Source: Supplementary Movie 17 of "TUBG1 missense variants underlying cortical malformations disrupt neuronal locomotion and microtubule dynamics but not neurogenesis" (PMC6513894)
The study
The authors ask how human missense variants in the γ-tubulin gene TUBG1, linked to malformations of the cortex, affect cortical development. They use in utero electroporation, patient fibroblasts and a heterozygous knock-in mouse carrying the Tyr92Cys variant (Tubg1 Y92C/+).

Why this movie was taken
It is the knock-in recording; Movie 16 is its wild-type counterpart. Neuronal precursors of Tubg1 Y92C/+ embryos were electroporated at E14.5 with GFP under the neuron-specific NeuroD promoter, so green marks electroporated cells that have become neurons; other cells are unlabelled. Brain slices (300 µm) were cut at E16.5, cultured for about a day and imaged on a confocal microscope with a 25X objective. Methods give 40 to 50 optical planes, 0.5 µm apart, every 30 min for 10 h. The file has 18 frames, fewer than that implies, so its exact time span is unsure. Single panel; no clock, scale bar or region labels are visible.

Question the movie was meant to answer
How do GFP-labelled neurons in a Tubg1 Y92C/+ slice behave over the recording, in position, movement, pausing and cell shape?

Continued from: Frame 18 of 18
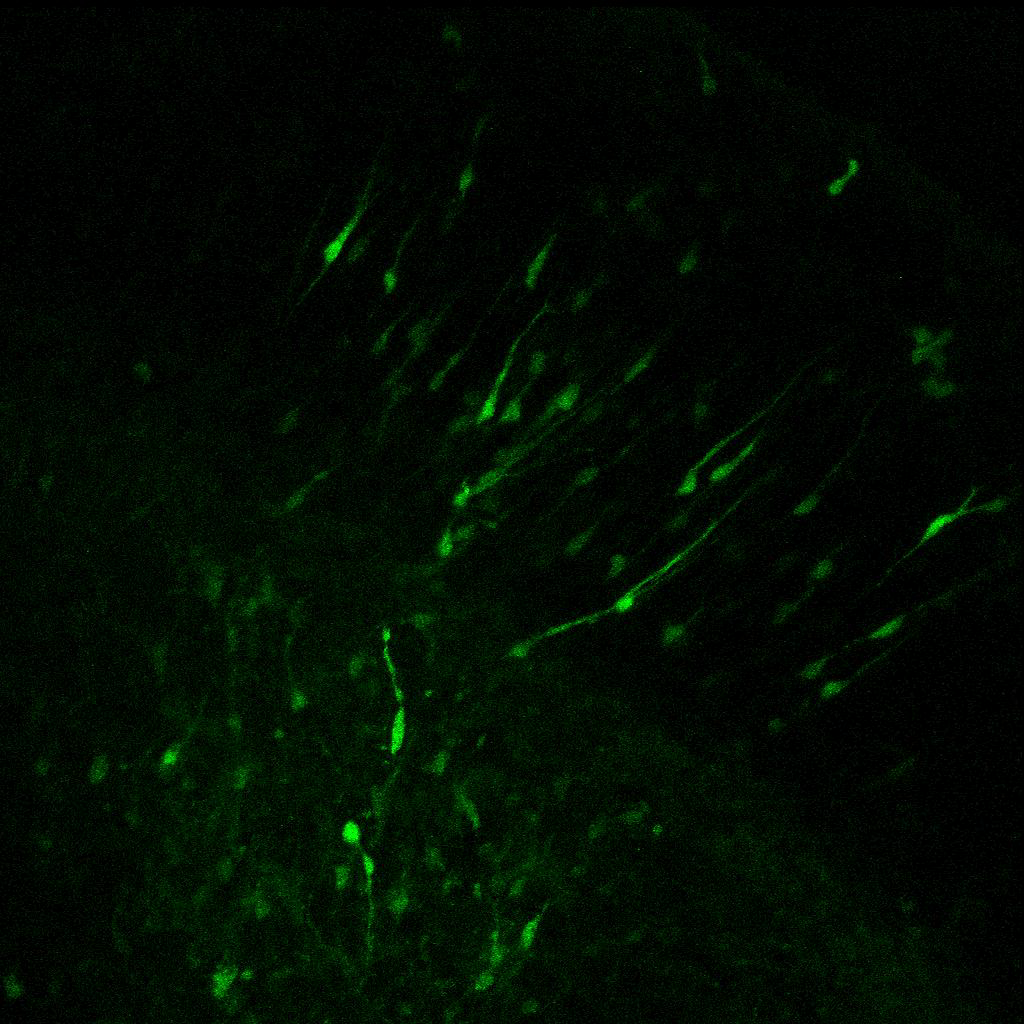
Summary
Y92C/+ neurons migrate by extending a leading process, then drawing the nucleus into it, probably with microtubules and motors. Nominal times assume 30-min intervals, which the file does not confirm. At frame 1 (0 h), irregular neurons crowd the deep zone while bipolar neurons in the plate point toward the pia. By frame 5 (about 2 h), the leftmost, a border and some mid-plate somata have advanced while others hold. By frame 11 (about 5 h), stepwise nuclear jumps are clear, one deep neuron has replaced two slender processes with one long pia-ward process, and another has moved about a body length away from the plate. By frame 14 (about 6.5 h), the newly bipolar soma follows, and one border neuron overtakes its partner. That neuron jumps again at frame 18 (about 8.5 h). The leftmost neuron slows after frame 8 and holds from frame 14. A rounded deep soma stays fixed from frame 5 to 14, then creeps slightly away from the plate. Movement is therefore timed cell by cell, with pauses ranging from brief to nearly the whole recording.

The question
The movie answers partly. It shows clearly that Y92C/+ neurons can polarise, enter the plate and translocate: frames 5 and 11 show somata advancing, frames 11 to 18 show jumps and pauses, and frames 14 and 18 show one border neuron passing another. Shapes range from spindles with long pia-ward processes to a rounded deep cell whose process faces away. Many neurons end close to where they began, with leading processes intact, so holding is common. It is also common in wild type: in rough automatic tracking of plate somata, drift removed, a soma moved more than about a third of its length in 7% of intervals here (59 tracks) and 5% in Movie 16 (73 tracks). With one slice each, fast movers often lost and equal scale and timing assumed, this cannot show a difference in speed or pausing; curated tracks from several slices are needed. A one-step signal drop between frames 4 and 5, slow dimming later, focus shifts and crowding make deep cells especially uncertain.

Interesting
1. One border neuron keeps its leading process but never translocates, while its partner advances through nearly the same place. Its standstill is probably cell-intrinsic, such as failed nucleus–centrosome coupling (moderate confidence). Label centrosome, nucleus and growing microtubule ends in both genotypes.

2. Two deep neurons point away from the plate. One moves about a body length along its process by frame 9; the rounded one lengthens its process, and after frame 14 its soma creeps toward a swelling there. They may be misoriented, or be normal multipolar cells, which elsewhere move up, down and sideways (PMC4231986); beading from stress is also possible for the swelling (I am confident of the shapes and directions, not of the cause). Label centrosome and radial glia, and count such cells in both genotypes.

3. The newly bipolar deep neuron's process tip nearly holds from frame 11 to 18 while its soma creeps toward it and slims. The tip may be anchored, letting the nucleus be pulled against it (low to moderate confidence; a process leaving focus could mimic this). Image adhesion markers and cut the process by laser: the soma should stop if the anchor matters.

